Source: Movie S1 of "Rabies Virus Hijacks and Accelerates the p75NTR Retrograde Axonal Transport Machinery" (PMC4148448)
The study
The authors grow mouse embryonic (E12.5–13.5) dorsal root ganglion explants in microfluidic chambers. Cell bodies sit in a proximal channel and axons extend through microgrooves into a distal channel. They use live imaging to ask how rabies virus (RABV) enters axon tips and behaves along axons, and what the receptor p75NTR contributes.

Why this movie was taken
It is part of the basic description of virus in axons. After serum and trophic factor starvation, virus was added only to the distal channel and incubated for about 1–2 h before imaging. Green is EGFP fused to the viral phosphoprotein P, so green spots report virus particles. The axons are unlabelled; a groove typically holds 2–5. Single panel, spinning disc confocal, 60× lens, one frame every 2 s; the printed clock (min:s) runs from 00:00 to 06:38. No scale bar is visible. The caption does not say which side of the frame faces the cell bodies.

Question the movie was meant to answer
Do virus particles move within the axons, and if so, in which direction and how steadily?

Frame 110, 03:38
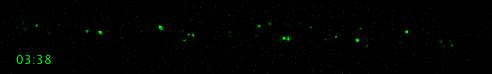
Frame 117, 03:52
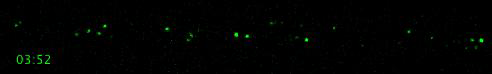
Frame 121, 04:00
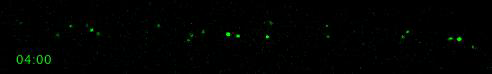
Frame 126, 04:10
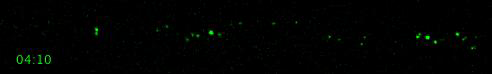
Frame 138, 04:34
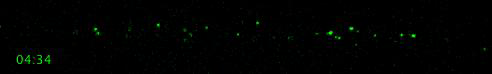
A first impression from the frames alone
Parked carriers sometimes start backward just as a runner arrives beside them or leaves them. Seen: three notable backward movements coincide with an encounter. A dim carrier backs up as the runner that paused beside it leaves (by 03:38). A parked carrier backs up until it lies beside the oncoming pair's leader, stops after the pair has passed and drifts forward again (04:10-04:34). A bright parked carrier starts a fast backward run just after a dimmer one comes in beside it and stops there (about 05:40). Known: opposing motors can act on the same endosome and share microtubules. Inference: close encounters might tip the motor balance through collision, motor exchange or competition for a track. Many passes leave parked carriers unmoved, so this may be chance in a crowded groove. The notes treat the cases separately; the possible common cause has not been tested.

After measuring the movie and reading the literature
Backward steps beside passing carriers: chance not excluded
In axons crowded with rabies virus carriers, parked carriers do sometimes step backward with another carrier close by (5 of 11 checked backward steps), but other carriers pass so often that about 4 of 11 would be expected by chance.

The link between encounters and backward steps did not pass its main test, and whether partners share an axon cannot be tested here because the axons are unlabelled.

In this groove rabies-carrying particles stream leftward, towards the cell body, past parked ones. The first reader saw three parked carriers move backward as another carrier arrived or left, and asked whether encounters tip the balance of opposing motors.

Two of the three movements are clear, and the third is probable. Near 05:40 a bright carrier runs back 35 pixels (about 8 µm) in five frames, one frame after a dimmer one comes alongside; the arrival slows but does not stop. At 04:04 another backs up about 10 pixels and later returns, but it starts while the oncoming leader is still about 7 µm away. Near x 428 a dim spot is hidden for two frames under a paused runner and then appears upstream; identity is inferred.

Passing is frequent: 36% of parked carrier-frames have a mover within 8 pixels in the preceding 4 s. Raw tracking gave 12 of 21 backward onsets at encounters against 8.1 by time-shifting (p 0.05-0.07). Runners crossing parked spots cause identity swaps; a filter that ignores encounters rejected 8 onsets, 6 of them at encounters. What remained was 6 of 13 against 4.6 (p=0.29). By eye, not blind, it was 5 of 11 against 4.3 (p=0.45), and 7 of 13 with the two missed events added (p=0.15). Of 107 encounters, 5 went with verified backing.

None of four other movies showed a significant excess; four RABV movies together gave 28 of 73 against 24.6 (p=0.21). Against my reading, S1, S6 and S7 each lean upward: 32 of 74 against 21.8 unfiltered (p=0.008), 18 of 46 against 13.2 filtered (p=0.08). That subset leaves out S8 after the fact. Planted effects were found in 87% of trials at 80% coupling but in 33% at 60%, so a weak effect is not excluded.

The paper plots anterograde velocities, more without p75NTR, and shows wavering parked carriers, but I found no link to encounters. The nearest paper I opened reports a moving cargo turning after a head-on collision; a review describes stationary cargo hindering movers.

The simplest reading is spontaneous reversal in heavy traffic, with striking coincidences picked out. Seen: the backward steps and the counts. Untested: their cause.

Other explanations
(a) Encounters trigger a minority of reversals (collision, motor exchange, track competition): about 12%. For: event 3 starts one frame after a neighbour is within 4 px along the axon; event 1's partners share a lane within 0.5 px; three RABV movies lean above chance. Against: no movie significant after filtering; S8 is below chance; partners in events 2 and 3 are 0.8-1 µm apart sideways and may lie in different axons. Mechanism untested.
(b) Identity swap or blending during passes: in S1 the filter rejected 8 onsets and 6 of these were at encounters (images), so it inflates the raw count. About 30% as the explanation of event 1 only; events 2 and 3 are resolved spots.
(c) Crowded spots that make both pausing and reversing likely, without direct contact effects: about 10%, not tested.
(d) Stage, axon or focus movement: under 3%; neighbouring parked carriers stay put in the same frames.

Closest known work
PMC10645962 (opened, passages), nearest: label-free imaging in live cells; a cargo turns after a head-on collision with another cargo or at an obstacle. Same: an encounter with reversal. Different: the mover turns, partners are resolved, no virus, not a parked axonal carrier. Only the parked carrier's response would be new, and that link is not shown here.
PMC6823667 (opened, passages): review; stationary cargo impedes movers in axons, opposing motors cause frequent reversals. Different: effect on the mover.
PMC4695265 (not openable; title seen): 'Cargos slow down when crossing stationary organelles'. May fit the slowing of the dim runner in event 3; untested.
PMC7373733 (opened, passages): virus transport cultures; nothing on encounters in the passages read.

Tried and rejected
Unfiltered tracking, 12/21 vs 8.1 (p 0.05-0.07): not taken as evidence because swaps concentrate at passes. Pooled unfiltered S1+S6+S7, 32/74 vs 21.8 (p=0.008): chosen after the fact and swap-prone; 18/46 vs 13.2 (p=0.08) after filtering; unfiltered with S8, 48/126 vs 45.5. S6 NGF channel 1/25 vs 4.8. Forward onsets: S1 13/31 vs 12, S6 10/42 vs 5.5, p=0.04, S8 52/111 vs 52.4. Varied radius, window and threshold. Left-end carrier x 82-88 as event 1: no matching runner. The tracker lost event 2 and never scored event 1; both added by hand. The swap filter still passes a few doubtful tracks (x428 f80, x482 f186).

